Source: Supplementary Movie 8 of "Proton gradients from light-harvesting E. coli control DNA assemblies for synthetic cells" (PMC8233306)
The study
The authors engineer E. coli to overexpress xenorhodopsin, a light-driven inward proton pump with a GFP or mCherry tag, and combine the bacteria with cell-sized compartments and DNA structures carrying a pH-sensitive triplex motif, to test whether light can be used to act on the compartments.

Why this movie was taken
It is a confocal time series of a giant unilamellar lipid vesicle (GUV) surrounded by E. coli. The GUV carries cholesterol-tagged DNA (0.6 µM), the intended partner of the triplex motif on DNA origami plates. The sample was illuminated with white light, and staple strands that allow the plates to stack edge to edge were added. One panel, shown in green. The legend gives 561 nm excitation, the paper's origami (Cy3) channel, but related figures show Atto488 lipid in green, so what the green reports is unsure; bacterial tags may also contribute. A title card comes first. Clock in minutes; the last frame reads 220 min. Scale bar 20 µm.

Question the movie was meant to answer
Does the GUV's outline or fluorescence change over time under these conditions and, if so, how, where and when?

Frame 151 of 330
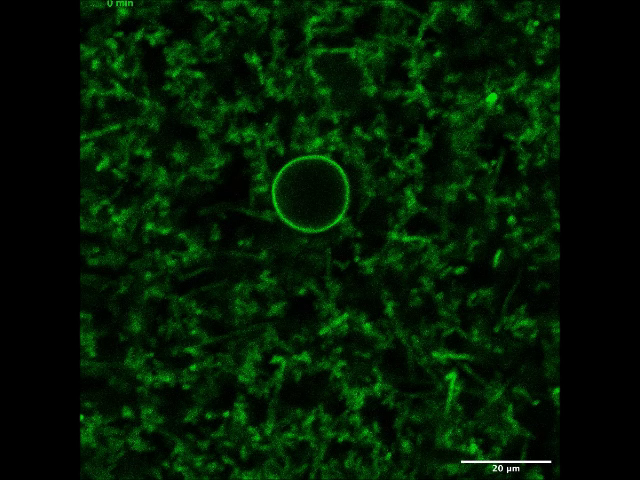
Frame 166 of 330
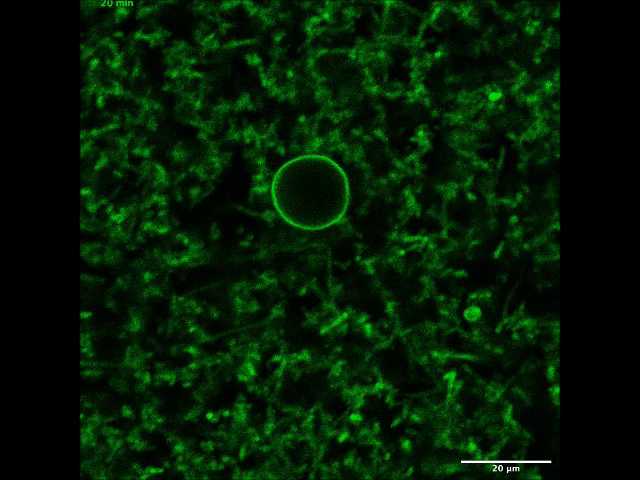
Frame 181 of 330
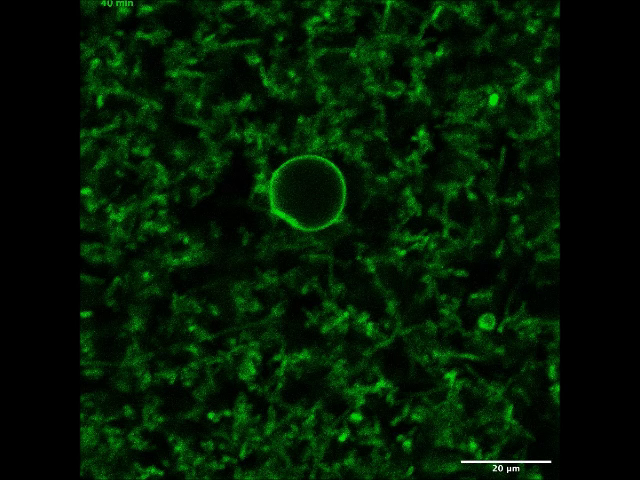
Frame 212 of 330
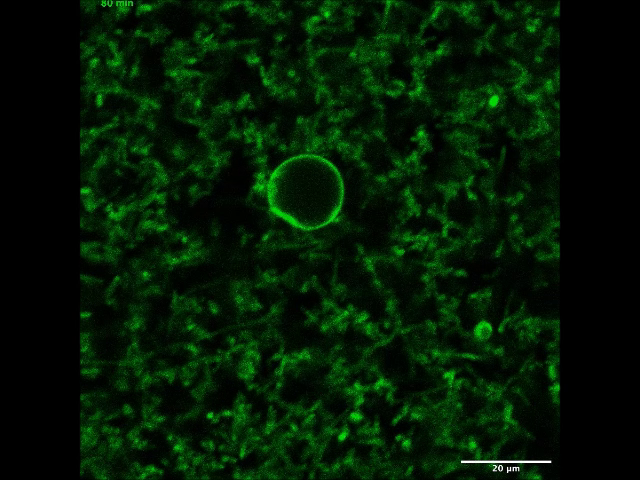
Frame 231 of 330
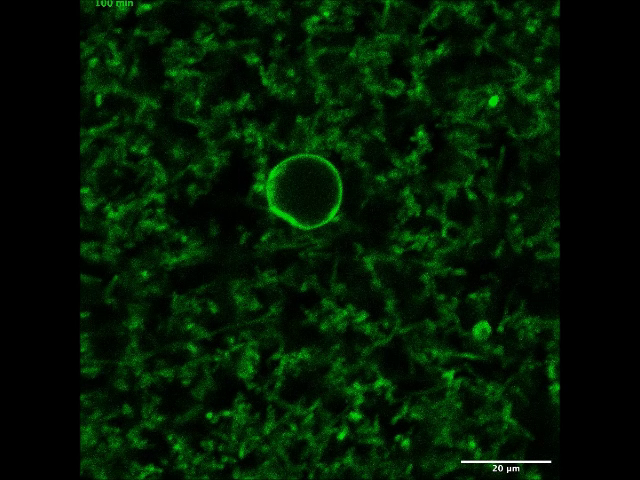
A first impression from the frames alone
The outline shrinks by about 9% in diameter yet stays nearly round, leaving membrane area unaccounted for. The notes give an equivalent diameter falling from about 16.6 to 15.2 µm. If the vesicle were a sphere throughout, that would mean roughly 23% less volume and 16% less area. Lipid bilayers stretch or compress only by a few percent, so simple deflation should leave obvious slack, yet the section shows only flat segments and no large folds. The missing area may lie in out-of-plane flattening, in small folds or tubes within the thick bands, or in shed membrane. Alternatively the vesicle moved off its widest level. The narrowing is seen; the area budget is inference.

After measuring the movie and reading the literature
Vesicle outline narrows; missing membrane is not shown
In one movie of one artificial lipid bubble, its ring-shaped cross-section narrows by about 9% over 220 minutes, but a shift of the imaging plane could explain much of this, so the movie does not show that any membrane has gone missing.

No test available here can say why the outline narrows: there is one vesicle, one slice, no z-stack and no measured osmolarity. The leading explanation, a shift of the imaging plane, was tested further and came out weaker than I first wrote.

Seen: in 11 of 11 steps between the movie's 12 distinct images the traced outline falls, from 16.52 to 15.04 µm, 9.0%. The smooth upper-right arc contracts too, so facets alone do not explain it, and the bacterial lawn does not change scale. The figure is 6% at the outer edge and 14% at the inner.

Not shown: missing membrane. A sphere of fixed size cut 3.5 µm off its equator gives the same final ridge diameter and roughly the same inner and outer edges. Two things suggest that the plane moved. The lawn stays sharp but changes content, with 61% of bright patches from 20 min still recognised at 220 min. The one small vesicle nearby widens, then narrows with a brightening centre, although it also moves sideways and is too bright inside to behave as a clean hollow shell.

Against a pure shift: simulated lawns allow only about 1.2-2.2 µm over the movie. A start at the equator exceeds the allowed shift in 6 of 7 intervals; the model fits under all limits only if the movie began about 2.5 µm off the equator, or if the vesicle moved vertically, which nobody saw. Only 1 of 2 thin rim sectors broadens as predicted: the top does, while the right fits a constant width better. The vesicle also moves about 1.6 µm sideways.

Water loss with area hidden in facets or bands is therefore a serious rival, helped by the near-doubled left-rim signal. Against it, 0 of 2 control vesicles shrink, but neither carries polymerised plates for hours.

The paper plots circularity, and Supplementary Fig. 26a probably shows this vesicle. I found no diameter, area, volume or focus measurement in the passages and figures opened; Fig. 5c looks slightly narrower afterwards.

Were the shrinkage real it would resemble known behaviour: vesicles without bound origami stay round with minor shrinkage after mild osmotic stress (PMC5824810). My estimate: 45% mainly section shift, 35% mainly water loss, 17% flattening, tilt or vertical motion. A z-stack at each time point would decide.

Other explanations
A. Real water loss with area held in facets, folds or buds: about 35% as the main cause. For: steady fall in 11 of 11 steps; the smooth arc contracts; the right rim keeps near-constant width until 160 min; the left rim's integrated signal nearly doubles (851 to 1568); the small vesicle's late narrowing could be deflation. Against: 0 of 2 control vesicles shrink; nominal osmolarity roughly matched (195 mOsmol sucrose against 75 mM NaCl + 10 mM MgCl2), though evaporation is unmeasured; the top rim broadens; the small vesicle first widens. The brighter left rim may be tilted membrane or more origami instead. B. Out-of-plane flattening, tilt or vertical motion of the vesicle in the lawn: about 17%. For: one-sided broad rim, sideways motion. Against: nothing direct; untestable without z. C. Membrane shed or compressed: about 3%; no fragment is traceable to the vesicle, and bilayers cannot compress by 16%. D. Scale change or tracing artefact as the main cause: excluded. Causes may combine.

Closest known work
Nearest: PMC5824810 (opened, passages): after a 10% osmolarity rise, vesicles without bound DNA origami regain a spherical shape with only minor shrinkage or blebbing; linear, flat-binding origami gave no significant shape change. Same: a slightly smaller, still round vesicle. Differs: deliberate osmotic shock, no polymerised plates. What is left as new is only the unexplained 9% narrowing of one slice. PMC10859933 (opened, passages): deflated vesicles store area in about 2 µm inward buds and a flattened base; differs: 40% osmolarity rise, no DNA. PMC11790494 (opened, passages): DNA rafts reshape vesicles at near-constant osmolarity, with equatorial slices and z-stacks, the control missing here. PMC12095062 (opened, passages): RNA nanotubes deform vesicles, argued not to be osmotic. PMC6081385 (not opened, search abstract): electroformed vesicles form inward nanotubes on deflation.

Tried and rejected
Scale change: rejected. Facets alone: rejected. My earlier statement that a start 1.5 µm off the equator closes the gap: withdrawn, about 2.5 µm is needed. Lawn correlation against implied shift or elapsed time: Spearman -0.94 against -0.83 over all pairs, but -0.90 against -0.93 without the first two images, so not decisive. Lumen brightening 11.6 to 18.1 as a focus sign: the model predicts almost none, so it is unexplained and not used. Lawn limits come from simulated lawns, not a measured z-stack; settling also lowers correlation, so they are upper limits. Checks (no output) and 17 (crash) were rerun as 23 and 24.

